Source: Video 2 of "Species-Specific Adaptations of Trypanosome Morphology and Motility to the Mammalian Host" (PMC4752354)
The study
The authors film several species of African trypanosomes, single-celled blood parasites that each carry one flagellum attached along the cell body, and compare their shape and swimming in blood, in more viscous fluids and among artificial pillars.

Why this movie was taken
It is one of a set of example recordings behind the description of swimming patterns in blood. It shows live Trypanosoma vivax from an infected mouse in a fresh, undiluted wet film of mouse blood, among blood cells. The strain is not stated for this movie (the paper uses IL 1392 and IL 2136). Single panel, greyscale light microscopy, no fluorescent marker. The authors drew a white line that traces the path of one parasite (by its posterior tip, as stated for Video S1) and a black circle, given as 25 µm across in Video S1 and probably the same here. Recorded at 500 frames per second, usually for 16 s; playback speed is not stated. There is no clock or scale bar in the frames shown.

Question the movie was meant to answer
How does a single T. vivax cell move through mouse blood over a period of seconds, and how would its path be classified?

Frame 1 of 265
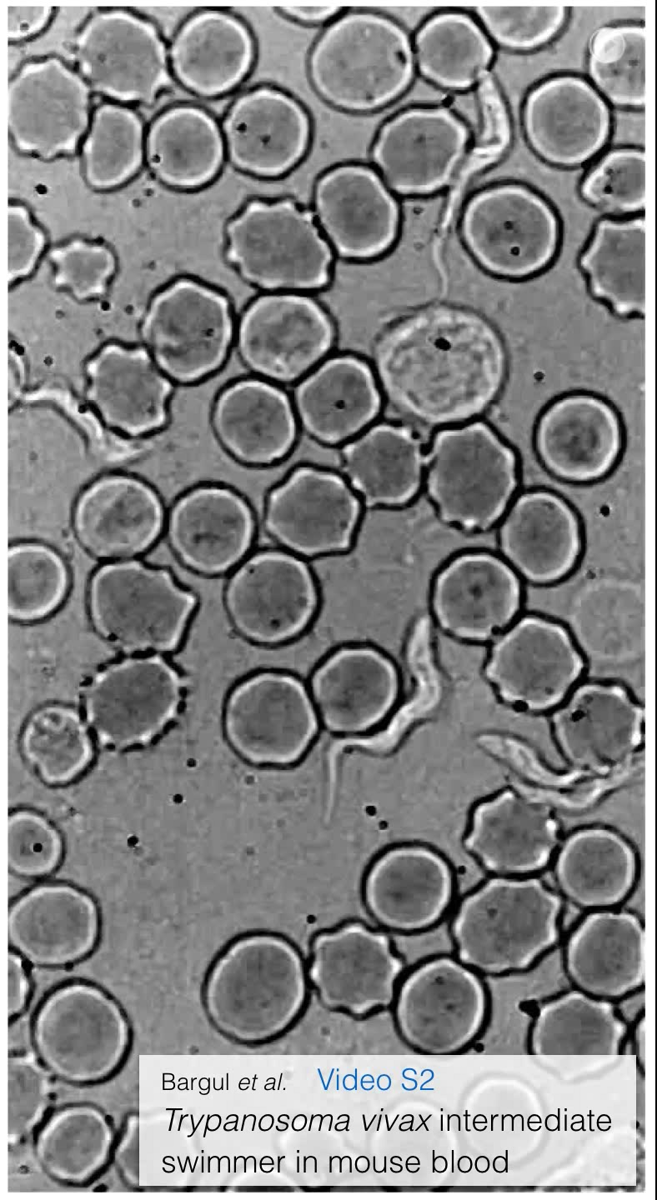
Several *Trypanosoma vivax* cells share a thin layer of plasma with mouse red cells, and their long, bent bodies are the motors under study. Each parasite carries one flagellum attached along its body, so the beating flagellum also bends the microtubule-supported cell. In trypanosomes generally, waves running from flagellar tip to base drive the cell forward, thin anterior end first, whereas base-to-tip waves can push it backward or reorient it. Neighbouring blood cells can obstruct this motion or give the parasite something to push against. The movie asks how these beats add up over seconds: sustained travel, turning in place, or a mixture, which the authors' title calls "intermediate."

The central parasite curves around a red cell, with its thin end, probably the anterior with the free flagellar tip, extending into open plasma. Another parasite's slender end reaches a large granular cell, probably a leukocyte. Near the central parasite, two elongated profiles lie together; they could be two neighbours or a dividing or folded cell. Many red cells are scalloped, probably crenated in the wet film, while others remain smooth and round. The bends suggest active beating, but one frame cannot establish wave direction or swimming, and no track is drawn yet.

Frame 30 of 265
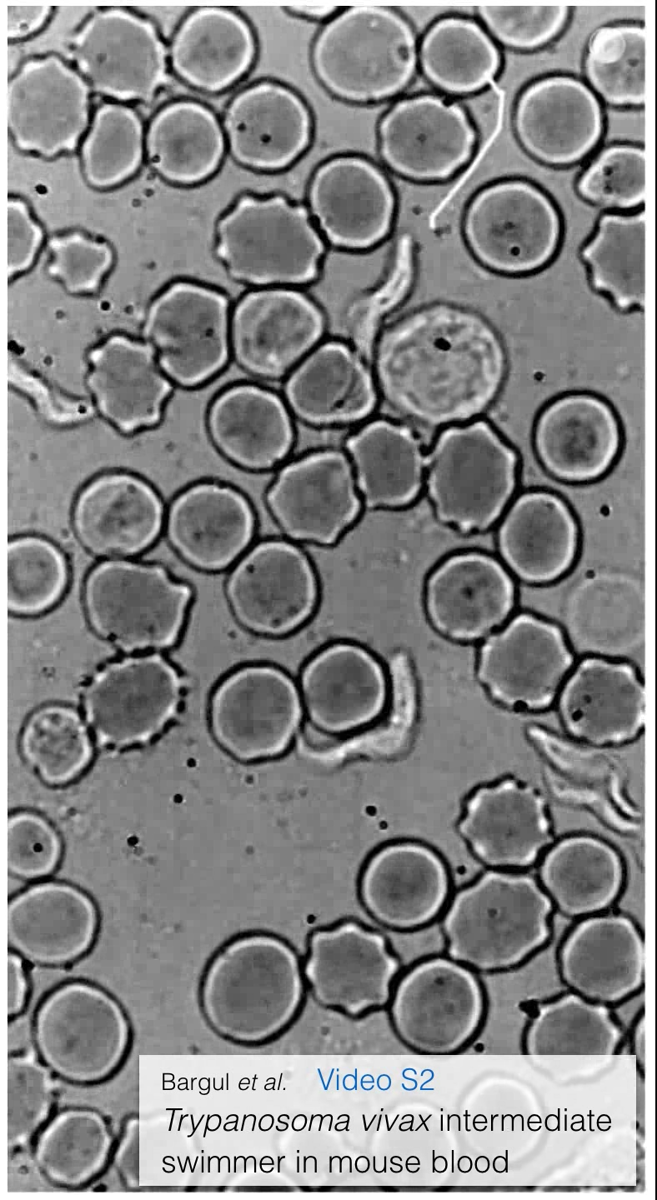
The upper parasite is now swimming forward, and the path line being drawn behind it shows that it, rather than the central cell I focused on earlier, is the tracked one. Its slender end leads through the gap between the granular cell and neighbouring red cells, and its blunt posterior follows by about two red-cell diameters. This supports the slender end being anterior and fits net propulsion by tip-to-base waves, although the sampling is too sparse to follow a single wave. The opening stillness is a held image, since every cell is frozen. A red cell at the gap distorts as the parasite enters, so the crowding probably guides it as well as resisting it.

The central parasite also beats, its thin end swinging and then tucking beside its red cell, yet it gains little ground. Beating alone therefore doesn't guarantee travel. The paired profiles move together and seem joined at one end, making a dividing cell more plausible, though not certain.

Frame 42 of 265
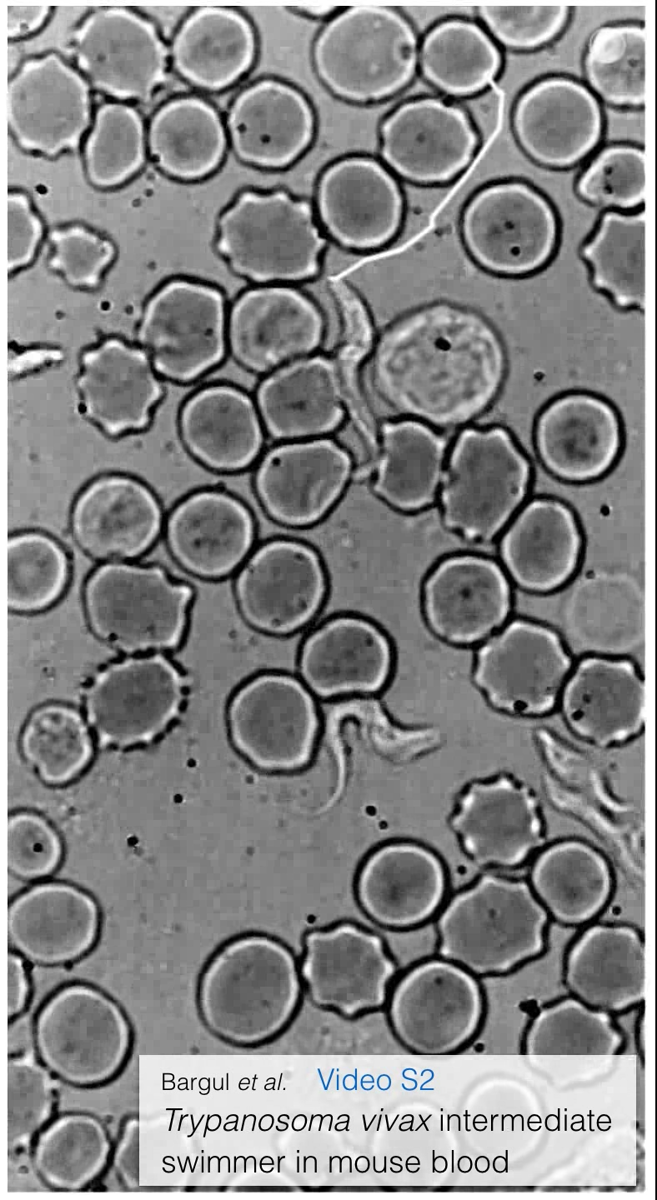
The tracked parasite is wedging itself through the red-cell cluster, and its flagellar beating exerts enough force to part the cells ahead. Its slender anterior enters a junction where two red cells had been touching. One of them dents, then rounds out as it is pushed aside, and others along the parasite's flank shift away too. These cells are deformable, movable obstacles, and their resistance may also give the bending body something to push against.

The anterior advances quickly at first, then almost stalls in the narrow gap while the posterior catches up. The posterior moves a little over one red-cell diameter, swinging sideways as well as forward, so the traced path includes body bending as well as net travel.

The central parasite's thin end sweeps from under a red cell into open plasma while its broad end swings outward. It jostles both neighbouring red cells but mostly reorients, spending its beating on local bending rather than travel.

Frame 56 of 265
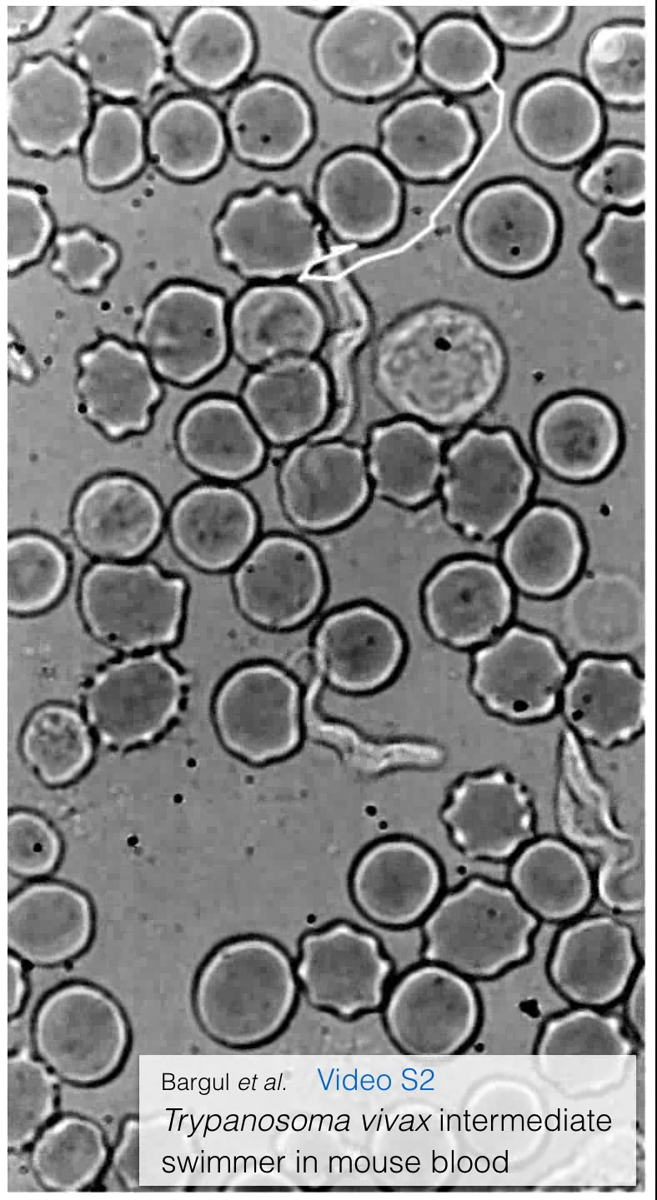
The tracked parasite has lost its forward run and is now probing and backing up within the cluster. Its slender anterior shifts out of the first gap to the junction between two neighbouring red cells, denting the lower one, which then moves across and closes the original opening. Meanwhile the posterior swings sideways, then retreats by about half a red-cell diameter, folding the path back on itself. Some of this retreat is probably the bent body straightening against its obstacles; a spell of base-to-tip beating could add to it, but wave direction cannot be resolved here. A short reversal would not by itself make this an "intermediate" swimmer, since the authors also report beat reversals in a persistent *T. evansi* swimmer; what counts is how long the cell fails to travel.

The central parasite's thin end sweeps back and wedges between two red cells that had been touching, while its broad end folds and extends, again without much travel.

The paired profiles share a pointed end while their other ends flex. Trypanosomes generally cleave from anterior to posterior, so late division remains plausible.

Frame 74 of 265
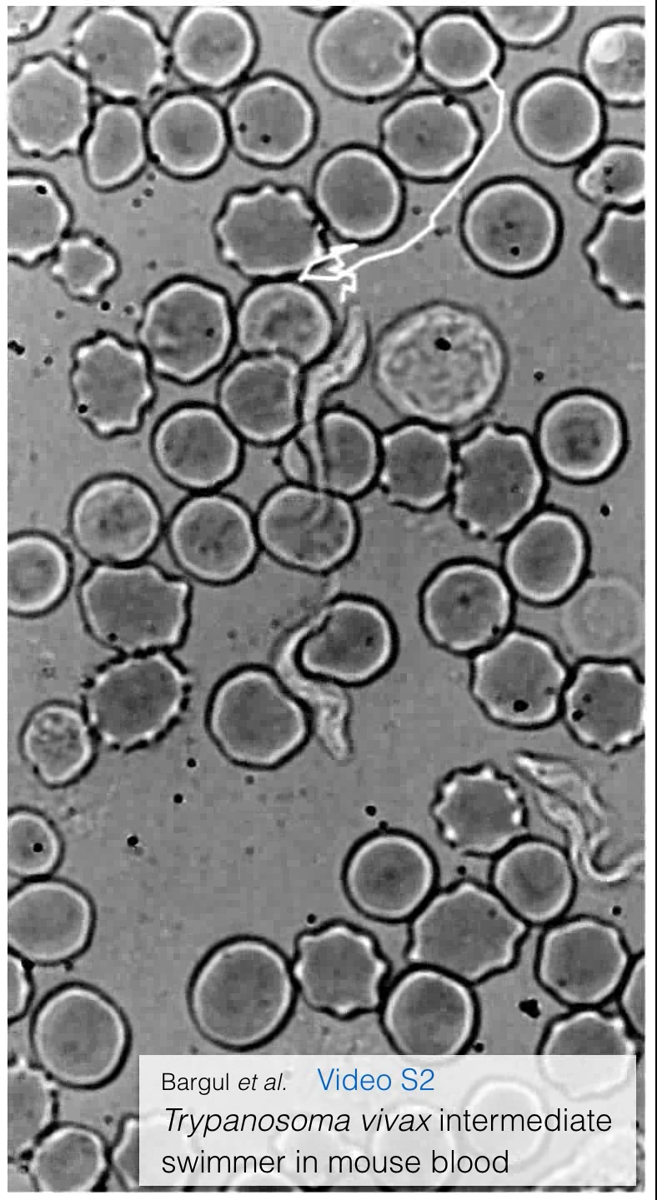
The tracked parasite has resumed forward progress by sliding its slender anterior over or under the red cell that had blocked it, so the reversal was a pause rather than a lasting change of direction. The anterior shows through that red cell as a curved line, then extends beyond it to overlap the next one. In a thin film, such overlap means passing above or below, not entering the cell. The posterior first mostly wavers, then moves forward by roughly half a red-cell diameter, while the thick body dents and displaces a flanking red cell. Renewed tip-to-base beating probably drives this slow advance, with the obstacles limiting its speed.

The central parasite deeply dents one neighbour, then hooks its thin end and wraps around the other, notching it. The first cell largely rounds out again, showing elastic recovery. The parasite's broad end swings widely, so it still mainly reorients.

The paired profiles travel a short way together, still joined at the pointed end.

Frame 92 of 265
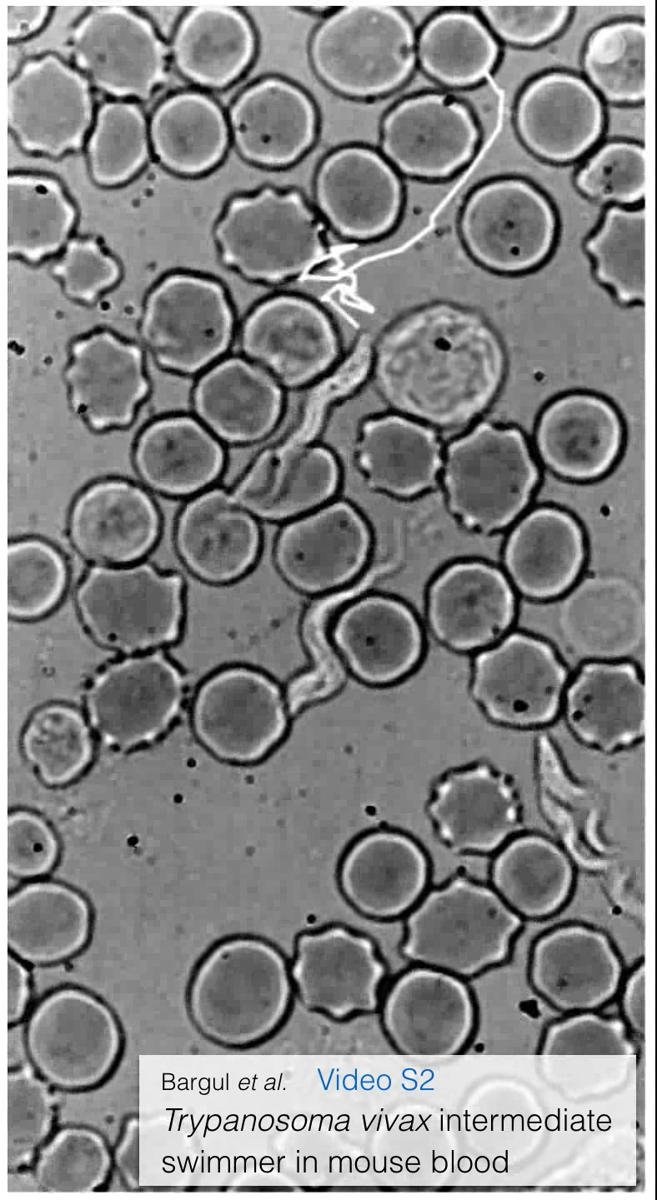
The tracked parasite is still beating strongly but is redirecting its front end rather than sustaining its forward run. Its anterior withdraws from the farther red cell, doubles back into a hairpin, then sweeps across the blocking red cell toward a neighbour on the other side. The posterior zigzags and gains less than half a red-cell diameter, so the renewed advance noted earlier was brief. A beat meeting resistance at the tip probably bends the flexible body and turns the anterior, letting the cell sample another route.

The hairpin dents one red cell into a crescent, which rounds out again once the bend passes. The blocking cell is drawn into a pointed teardrop, then broadens but stays distorted where the parasite crosses it. Its spectrin-supported membrane allows this stretching; the flagellum is probably pushing it out, though brief sticking could also pull it.

The central parasite's thin end hooks to one side, then the other, around its red cell, again mostly reorienting. The paired profiles still share a pointed end.

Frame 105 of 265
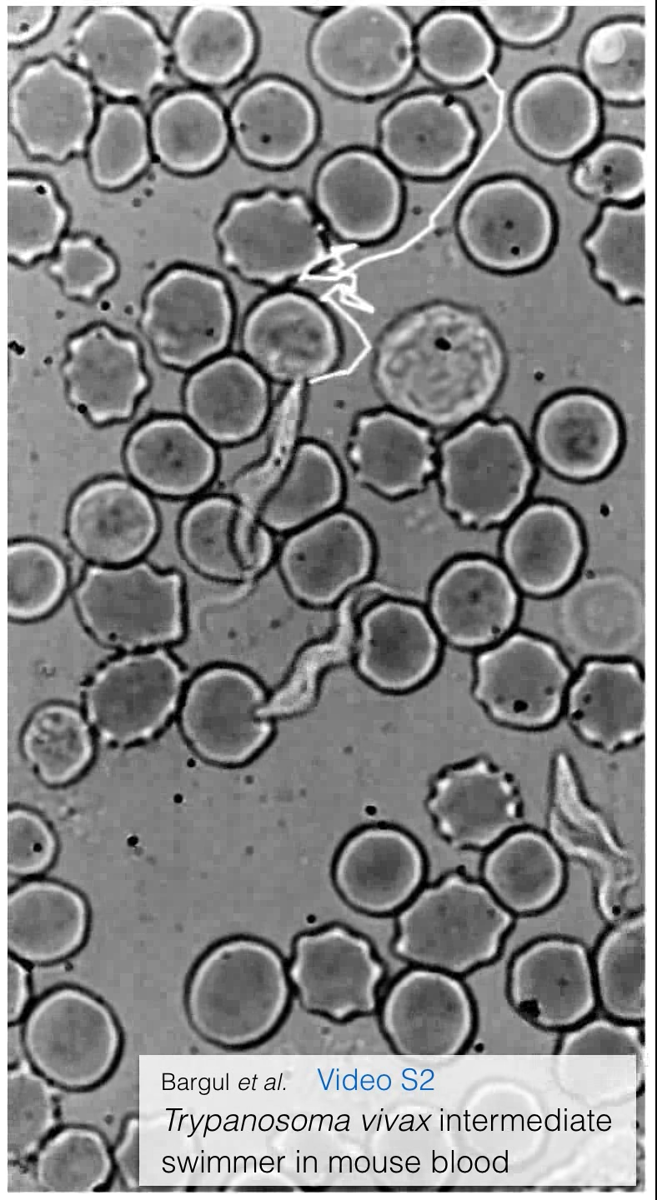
The tracked parasite has found a way through and is moving forward again, so the anterior redirection seen earlier opened a new route rather than ending the run. Its anterior straightens as it crosses above or below the neighbouring red cell, then emerges beyond it as a thin, curved end in open plasma. The posterior follows by nearly one red-cell diameter, swinging around the red cell beside it. This body-following-tip sequence fits tip-to-base propulsion, although individual waves remain unresolved. The former blocking cell loses its teardrop point and shifts aside, leaving a concave flank along the parasite; this favours pushing over lasting adhesion.

The central parasite's thin end hooks between two red cells, briefly indenting both, and then curls over one of them. Its broad end pushes against, and partly overlaps, the red cell behind it, giving a small rearward shift that could be bending or brief backward motion. The paired profiles flex but stay joined.

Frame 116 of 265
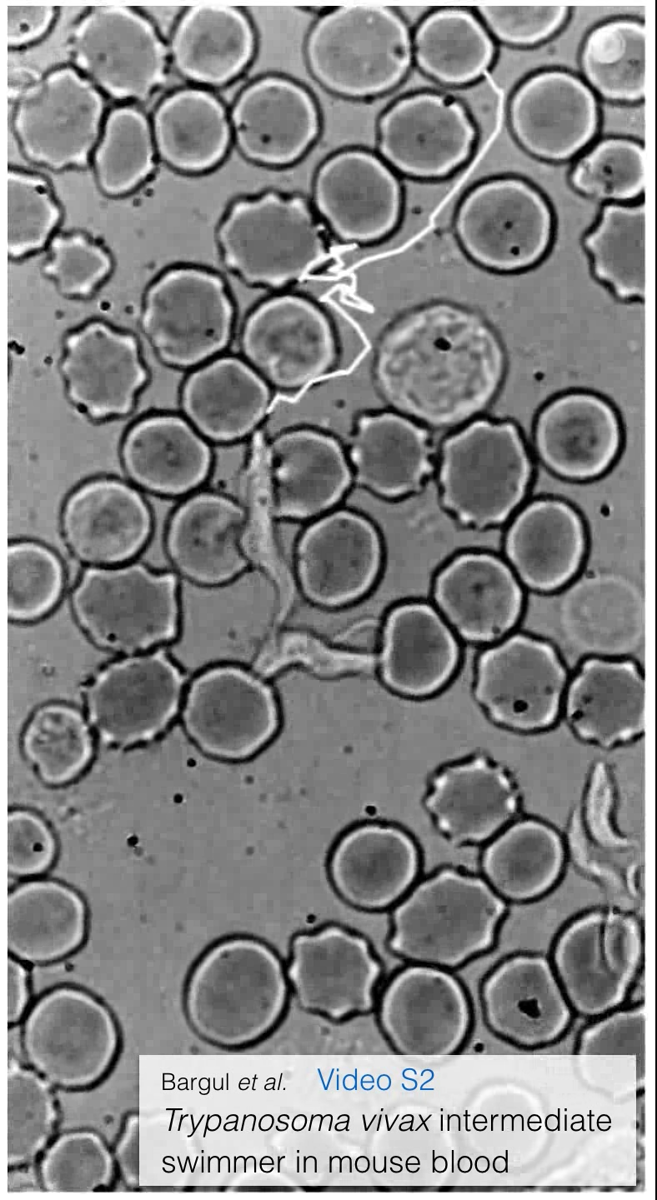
The tracked parasite keeps moving forward at about the same pace, while again steering with its front end. Its anterior slides off the red cell it had been crossing, swings through the open plasma to the opposite side, and comes up against the broad end of the central parasite. The posterior follows by roughly three-quarters of a red-cell diameter, and the body becomes straighter as it lies in the channel between red cells. Those cells carry notches along its flanks, while the next one rounds out, so the beat is probably pushing sideways as well as forward.

The central parasite pulls its broad end off one red cell and folds its front against another, pressing it into a bean shape. It then partly straightens, again reorienting more than travelling.

The paired profiles now show that the pointed end belongs to one body, while the second has its own tapered tip, set back against the first one's flank. In bloodstream *T. brucei*, daughters about to separate are joined in much this way, the posterior end of one to the side of the other (PMC4159584). Late division therefore remains plausible, though two entangled cells could look similar.

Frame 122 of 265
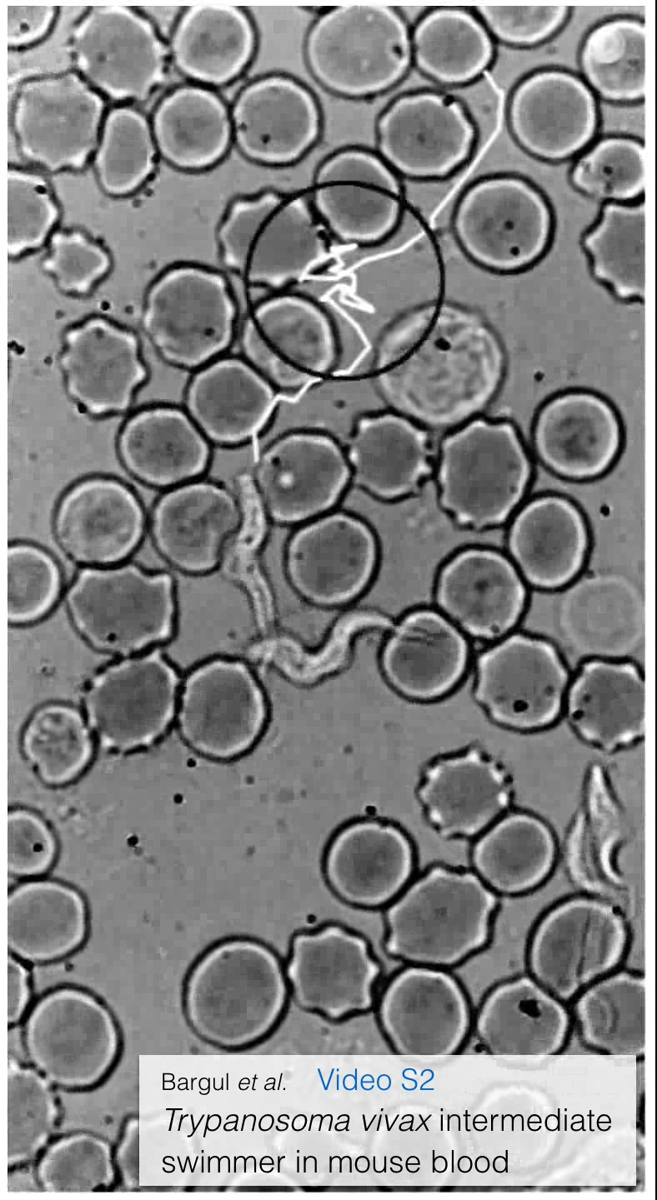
The tracked parasite keeps travelling away from where it was stalled. Its posterior advances about half a red-cell diameter down the channel as its body takes on a wavier shape, and the red cell on one flank loses its notch while the opposite one stays concave. The authors' circle now encloses the zigzag stretch where the parasite probed and backtracked, and the posterior already lies well outside it. In Video S1 such a circle marks a tumbling period, more than two seconds without travelling further than about one body length, so this probably illustrates the "intermediate" class: local tumbling, then escape into directed swimming. The circle spans about 2.2 red cells here but nearly four in Video S1, although it is drawn at almost the same size. This view is therefore probably more magnified, and the circle is nearer 14 than 25 µm if red cells are the same size in both.

The central parasite unfolds into an S as its thin end slides above or below the red cell it had been pressing, which rounds out again. The paired profiles keep the same arrangement, one pointed end with the second body's tip against its flank, so division remains unresolved.

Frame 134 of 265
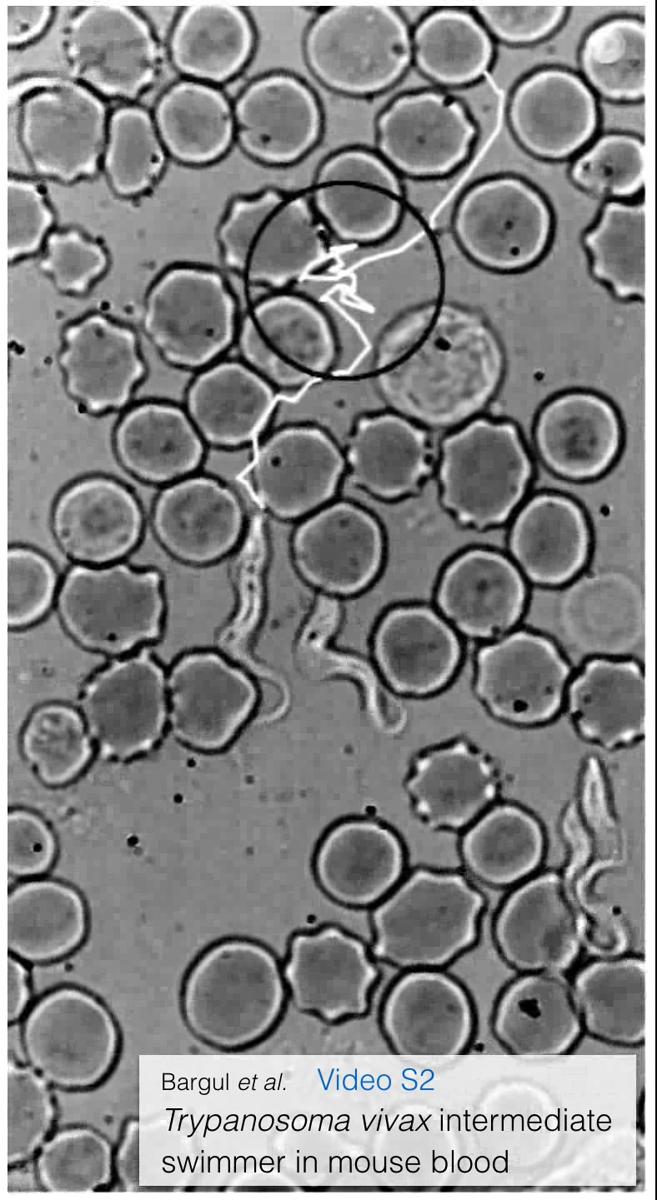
The tracked parasite continues its directed run. Its anterior leaves the central parasite, bends around the edge of a red cell and curls into open plasma, drawing that cell's margin into a blunt corner. The posterior swings to one flank and back while advancing about half a red-cell diameter. The red cell notched beside it rounds out once the body has moved past, which again fits elastic indentation.

The central parasite slides its thin end off the overlapped red cell, folds into a tight U, then unfolds with that end pointing into open plasma. Its broad end also shifts away from the tracked cell, so the contact was temporary, with no sign of lasting attachment.

The paired profiles keep their pointed end and flanking tip together while slender parts at the opposite end hook across a red cell, indent it and curl free. Those slender parts are probably anterior, making the pointed end posterior. That fits late division, but two separate flagella cannot be confirmed.

